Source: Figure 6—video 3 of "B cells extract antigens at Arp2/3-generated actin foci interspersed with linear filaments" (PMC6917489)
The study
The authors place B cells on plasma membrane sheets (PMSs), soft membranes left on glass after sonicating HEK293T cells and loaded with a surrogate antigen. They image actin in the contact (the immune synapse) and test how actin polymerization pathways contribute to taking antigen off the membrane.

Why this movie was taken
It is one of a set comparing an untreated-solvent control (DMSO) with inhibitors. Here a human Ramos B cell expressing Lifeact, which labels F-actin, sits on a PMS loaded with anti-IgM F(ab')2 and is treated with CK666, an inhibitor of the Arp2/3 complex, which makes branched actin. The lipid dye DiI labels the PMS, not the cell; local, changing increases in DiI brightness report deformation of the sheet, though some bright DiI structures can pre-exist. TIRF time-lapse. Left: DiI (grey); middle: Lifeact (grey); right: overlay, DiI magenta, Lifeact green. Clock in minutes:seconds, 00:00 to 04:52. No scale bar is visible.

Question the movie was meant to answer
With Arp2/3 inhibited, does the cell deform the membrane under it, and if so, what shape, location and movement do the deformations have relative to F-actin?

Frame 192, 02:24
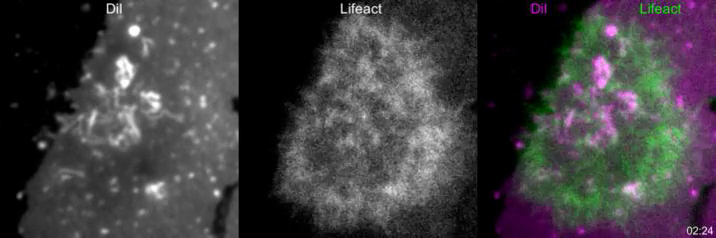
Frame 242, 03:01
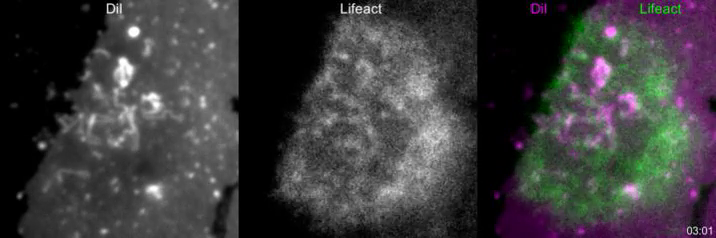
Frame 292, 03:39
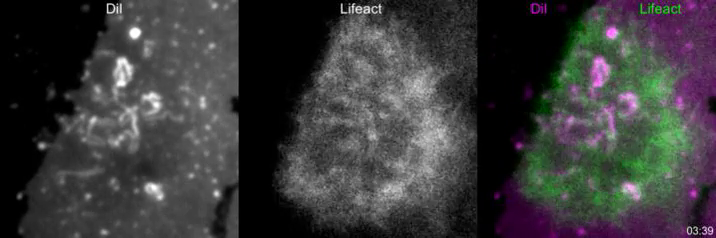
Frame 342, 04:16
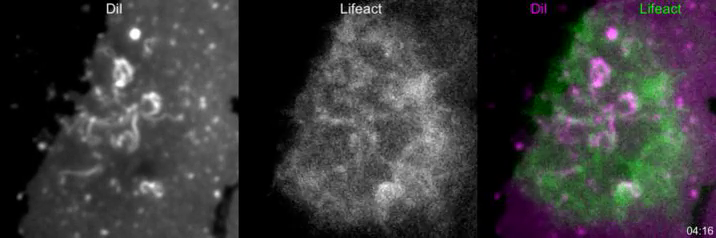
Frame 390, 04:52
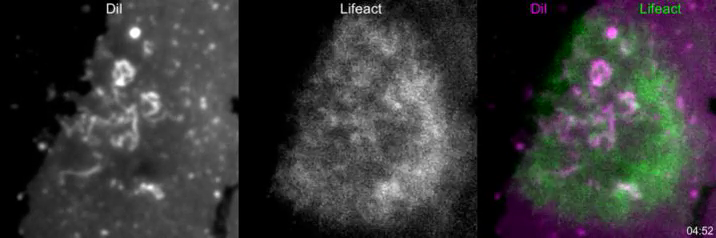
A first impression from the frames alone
A membrane thread extends inward with a small Lifeact focus riding on its tip. Seen: the thread lengthens, straightens and advances its inner end, then bends again, while a Lifeact focus stays at that end and little actin lines the shaft. Elsewhere, folds are lined or flanked by actin and mostly stay in place, so this tip-restricted, translating pairing is the exception. Inference: a small CK666-resistant actin structure may be drawing out a tubule or wrinkle, or actin may be assembling on the most curved tip.

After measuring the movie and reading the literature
Small actin spot rides a growing membrane fold
Under one B cell given an inhibitor of branched actin, one fold in the membrane beneath it lengthens twice with a small actin spot near its leading end and stalls in between while the spot is missing, but whether the spot drives the growth is not settled.

The limits come first. This is one thread in one CK666-treated cell, with two advances, one stall and one plateau. No perturbation tests cause, and the timing test came out against a leading role for actin in one of the two advances.

What is seen is clear. A fold near the sheet's free edge begins as an arch, becomes a hairpin, and pushes its bend inward about 1.3 um by frame 98 with an actin crescent on the bend. The actin then leaves the tip, the legs merge into a bright line and the tip stalls until about frame 190. A second focus then approaches along the distal shaft, and the tip advances again. The final jump near frame 265 is the meeting with a pre-existing DiI spot and is not counted as growth. Afterwards the focus stays while the fold only bends. The focus follows the tip better than any time-shifted path in both advances and the plateau, while paths placed elsewhere give weaker support, p 0.02-0.05. Its brightness is moderate. Bleed-through cannot easily explain it, since the stall has the brightest DiI and the least actin.

What causes the advance is unsettled. In the second advance Lifeact rises 6-12 s before tip speed; in the first it follows by about 24 s. Lifeact around the thread shows no inward flow, so the whole cortex is not carrying it. In an untreated cell, one hairpin snapped back after its faint tip focus faded, which suggests tension, but this thread slipped back only slightly when its focus was lost. Pooled deformations show actin rising with or after the membrane signal. I put traction by the focus at about 50% and actin following curvature at about 35%.

It is not a general rule. Strong tip actin accompanied 7 of 18 growth events in this movie, 6 of 35 and 4 of 35 in the two movies without inhibitor and 3 of 10 with SMIFH2, against roughly 20% by chance.

The source paper comes close. Fig 6C shows an untreated hairpin growing with actin near its tip; Fig 6G marks this very thread as a static CK666 tubule; and CK666 reduces foci without removing them, so residual Arp2/3 activity remains possible. What is left as new is the stop-and-go growth in this one cell: a new case of a known kind.

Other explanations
1. Actin assembles on, or is drawn to, an already curved tip: about 35%. For: step 1 order and pooled timing. Against: step 2 order; the stalled tip has little actin at the brightest DiI.
2. Wider cortical flow carries both: about 5%. Against: no inward Lifeact flow in three neighbouring boxes and a nearly fixed foot at x 60-65. Fine flow within the thread's own width is not resolved.
3. Chance overlap: about 6%. Against: time-shift and reversal tests. For: displaced-path p only 0.02-0.05, and only 2 advances.
4. Bleed-through, drift or local height change: about 4%. Against: stall and edge beads; a height change at the tip is not excluded in TIRF.

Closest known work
Nearest: PMC6917489 (opened), the source. Same assay; Fig 6C is the same kind of event without inhibitor. Left as new: the stop-and-go advance with a focus near the tip in one CK666 cell.
PMC6599028 (passages opened): invadosome-like actin protrusions give local forces and extract antigen on gels; no lateral membrane tubule with a tracked tip in the passages read.
PMC8236648 (passages opened): WASp-dependent foci support pod-like protrusions of germinal centre B cells on bilayers; no deformation of the presenting membrane in the passages read.
Abstract openings only: PMC10715734, Arp2/3-dependent centripetal actin foci; PMC9142150, mDia1 actomyosin arcs flowing inward.
Natkanski 2013, cited by the source, was not found by search.

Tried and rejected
The claim that actin leads the tip failed in 1 of 2 steps. The earlier whole-movie lag (Lifeact 7-15 s ahead, broad peak) mixed the two steps and is withdrawn as evidence of order. The claim that the pairing is exceptional failed, though in the second fold the tracked focus switches between two moving foci and lies 8-26 px behind the DiI edge, so it is not a tip-riding replicate. A centroid focus tracker stuck at x 64-75 and was discarded; the dynamic-programming track of a check is used. The start of the second focus (frames 110-170, contrast about 15) is near background and its origin is not claimed. Pooled Lifeact is enriched at DiI gain and loss alike (main 0.51 and 0.44 SD; gain in videos 1, 2, 4: 0.18, 0.55, 1.47). The census is automatic and unchecked by eye; many video 2 events cluster at frames 176-190, suggesting a frame-wide change there.

